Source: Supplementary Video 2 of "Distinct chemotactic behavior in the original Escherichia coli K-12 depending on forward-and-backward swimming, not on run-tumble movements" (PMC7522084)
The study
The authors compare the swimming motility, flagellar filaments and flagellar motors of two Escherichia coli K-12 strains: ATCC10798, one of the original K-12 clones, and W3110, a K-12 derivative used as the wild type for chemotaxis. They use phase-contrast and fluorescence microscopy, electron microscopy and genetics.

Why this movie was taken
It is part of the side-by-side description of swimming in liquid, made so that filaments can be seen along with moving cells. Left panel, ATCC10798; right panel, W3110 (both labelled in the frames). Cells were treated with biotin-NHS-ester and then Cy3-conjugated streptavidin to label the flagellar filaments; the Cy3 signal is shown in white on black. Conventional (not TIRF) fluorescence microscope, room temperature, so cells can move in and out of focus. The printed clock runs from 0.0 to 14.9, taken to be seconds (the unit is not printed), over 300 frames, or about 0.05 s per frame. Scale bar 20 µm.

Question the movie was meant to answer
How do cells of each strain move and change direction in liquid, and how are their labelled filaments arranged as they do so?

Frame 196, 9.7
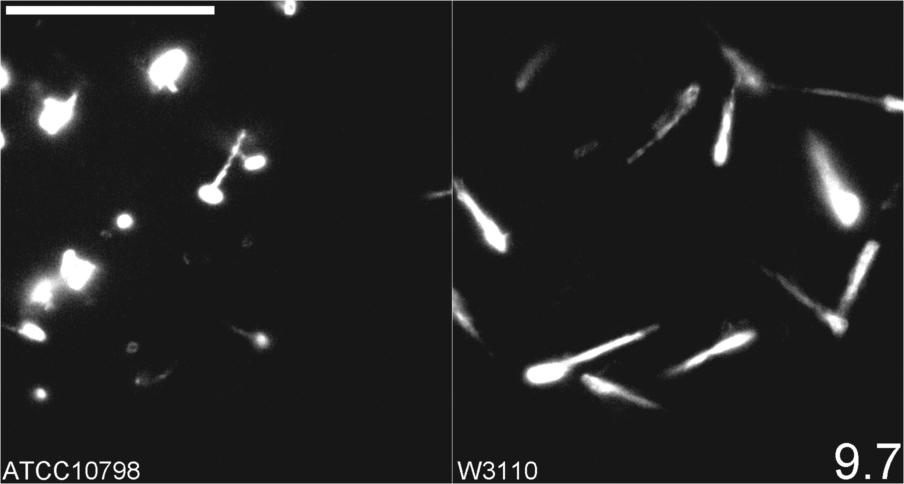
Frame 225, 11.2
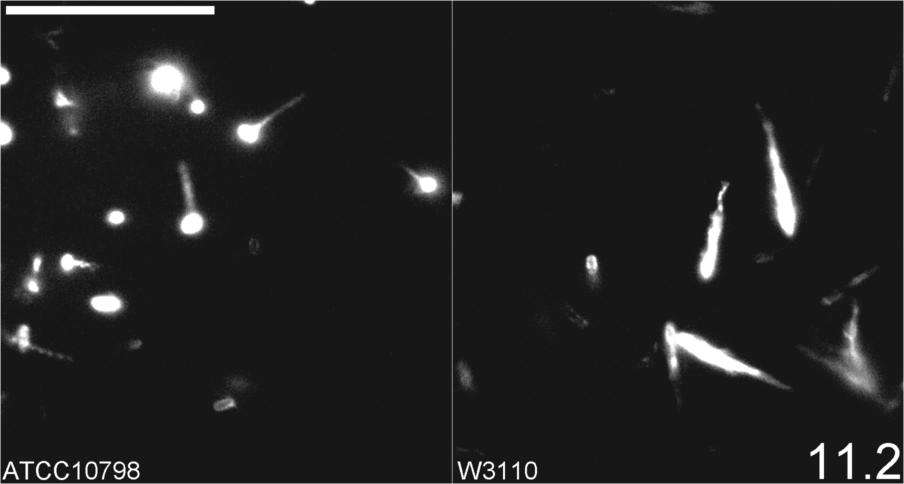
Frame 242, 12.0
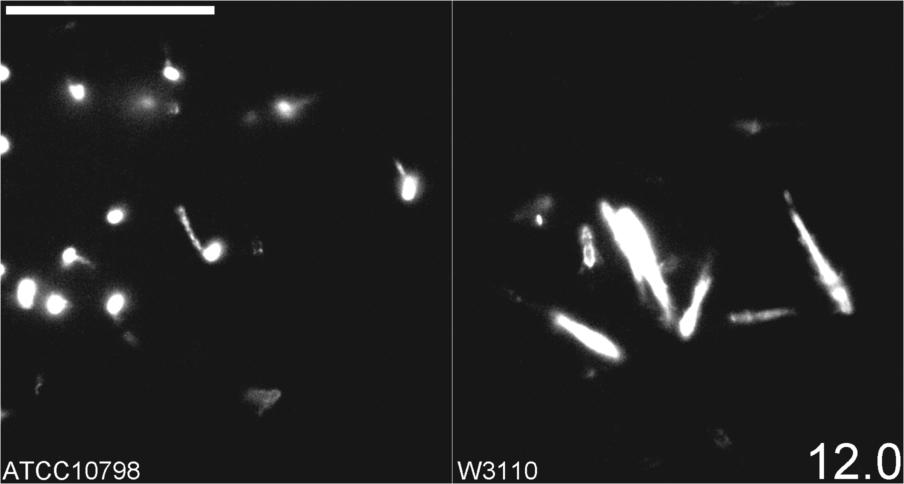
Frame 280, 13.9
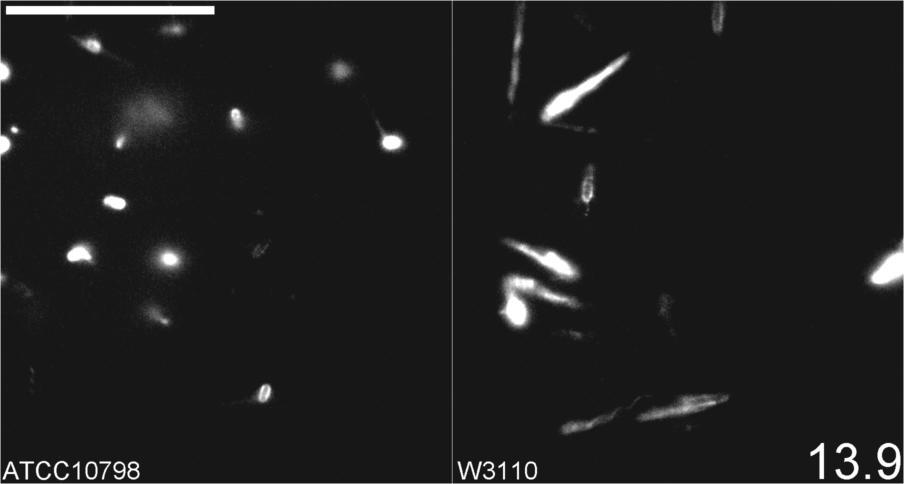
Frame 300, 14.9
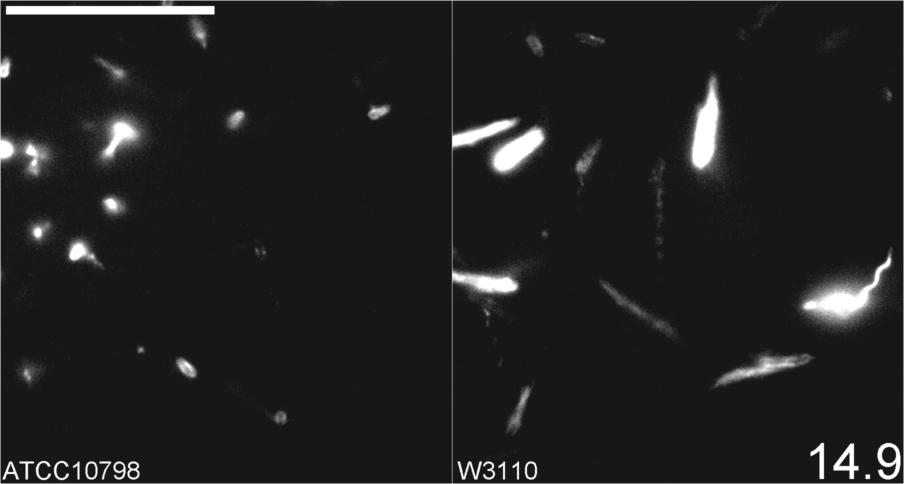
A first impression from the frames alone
Flick-like reorientation: the filament swings sharply during a short body-first interval. Seen: the cell stops filament-first travel, backs away from its tail by a few micrometres, and the tail goes from steep, to sharply bent near the body (242), to crosswise and bowed (257), to the other side (265). The cell then leaves along a new line. The same cell also pivoted at its earlier reversal (about 8.8-9.4 s). Established knowledge: in singly flagellated Vibrio, the hook can buckle under compression when pulling changes to pushing, producing a flick that turns a reversal into a new heading. Inference: an E. coli cell reduced to one working right-handed filament may turn by the same hook mechanics, which would be more than a plain 180-degree reversal.

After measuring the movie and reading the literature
A tail-pulled bacterium turns 100 degrees around reversals
One E. coli cell pulled along by its tail stopped, shuffled back and forth, and left about 100 degrees off its old line while its tail turned by about the same amount over 1.5 seconds, but this was not a quick flick and no rule linking turning to pushing could be shown in other cells.

What the claim needs first: a comparison of pull-to-push with push-to-pull turns, a paralysed-cell control, a stiffened hook and fast imaging. None is possible with these movies. The one test that could be run, turning rate in push against pull from the filament alone, did not support a general rule: 6 push bouts in 5 tracks, median 28 deg/s, against 19 deg/s in 20 pull bouts, p 0.33 against short pulls; only 2 of 6 push bouts turned more than 15 degrees.

What is seen, in one cell: a tailed ATCC10798 cell climbs tail-first at about 10 µm/s, stalls at frame 225, moves body-first twice (235-245 and 252-259) with a short tail-first step between, and leaves tail-first about 100 degrees off its old line. Fitted without the body, the filament turns by about the same amount, from about 98 to 200 degrees, between about 235 and 266. Less than half of that, about 44 degrees, falls in the two body-first bouts; it also seems to turn in the tail-first step, though the tail is poorly focused there. The near tail is angled at the body at 240-247 and the filament bows at 257-258. The first reader's turn is therefore real, but it is neither sharp nor confined to one body-first interval.

Two other reversals, at 50-56 and 92-97, also show the tail swinging as the cell goes body-first. Against them stand push bouts that hardly turn, such as 125-133 (2.6 µm, 4 degrees).

Mechanism is untested. A Vibrio flick fits the transition but not the slow course, and Video 8 shows no alternation of large and small turns, a weak test. The nearest known result is hook locking in single-flagellum Salmonella, also reported in E. coli: at CCW-to-CW switches the motor can swing the filament about the body. By the source paper's assignment pull-to-push is that same switch, but the published swing is faster and was in gel or liquid crystal. A second filament is common in these cells (mean 1.8) and could do it too.

The source paper describes reversals in this movie, and its Figs 1d and 4h plot wide, two-peaked turn angles that include turns of this size. What is left is one worked example of a filament through such a turn: an ordinary event of a known kind, of modest interest.

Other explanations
(1) Vibrio-like hook-buckling flick. For: near a pull-to-push switch, tail angled at body. Against: spread over about 1.5 s, more than half outside the push bouts, most other push bouts do not turn, and no alternation of large and small turns in Video 8 (r 0.06, shuffle 0.08, 34 pairs). 0.08. (2) Hook locking, where the motor drags the filament round the cell (PMC5703839): it occurs at CCW-to-CW switches, which is the pull-to-push switch here by the source paper's assignment. For: same switch, tail swings about the body. Against: reported drag lasts about 0.07 s in gel or liquid crystal with body and filament stopped; here the cell moves in liquid and the swing is slower. Cannot be tested at 20 Hz. 0.15. (3) A second filament acting off-axis: mean flagellar number 1.8; neighbouring cells show extra or doubled filaments; small extra spot at 254. 0.3, can coexist. (4) Wall, debris or neighbour: a faint object lies about 3-6 µm to the right; 0.12. (5) Rotational diffusion alone: about 100 deg in 1.5 s is large for body plus 5 µm filament (rough estimate, no dead-cell control measured); 0.1. (6) Tilt and defocus affect 248-252 and after 267, not the in-focus swings.

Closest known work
PMC7522084 (source, opened): reversals and the spread of turn angles in the same strain; does not show filament angle through a reversal. PMC5703839 (opened at passages) is the nearest on mechanism: labelled filament of single-flagellum Salmonella is swung about the body at CCW-to-CW switches by a transiently locked hook, also reported in a multi-flagellated E. coli strain; 67 of 146 switches reversed the filament. Same: filament swings at that switch, not at each one. Different: gel or liquid crystal, normal filaments, faster. PMC6048115 (opened at passages): theory that pushers with soft hooks are unstable, for multiple filaments. PMC9133114 (opened at passages): E. coli hook stiffens under torque. PMC9021275 (opened at passages): model of single-bundle turning, with the Vibrio flick. PMC6126814 (opened at passages): hook length and bundle stability. Left as new: only one example of a filament angle followed through such a turn in a curly-filament E. coli in liquid.

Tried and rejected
Tests the claim needs: (a) turn angle at pull-to-push versus push-to-pull, not measurable for enough events; (b) push versus pull turning rate from the filament alone, run and not significant; (c) paralysed-cell control, not available; (d) stiffened hook, not available; (e) fast imaging of a switch with a visible filament, absent from Video 3.
Went against the reading: filament-only push versus pull p 0.33; the filament keeps turning in the short tail-first step (131->153 deg); the cell also turned about 20-40 deg during its pulled run at 200-224; tail wobble of 30-44 deg in the stall; one pulled track turned at 76 deg/s; no alternation in Video 8. The Video 8 detector gives broad histograms in SHU102 and pYS10 too and was not tried on a known flicking species, so that null is weak. Video 1: 5 long tracks, reversals mostly 133-177 deg, one 94 deg turn. First tracker start failed. Frames before about 166 in the backward track were not used. The automatic bout finder missed the 92-97 reversal and put the first body-first bout at 230-239 with only -7 deg, while hand-set limits 235-245 give +26, so bout limits matter.

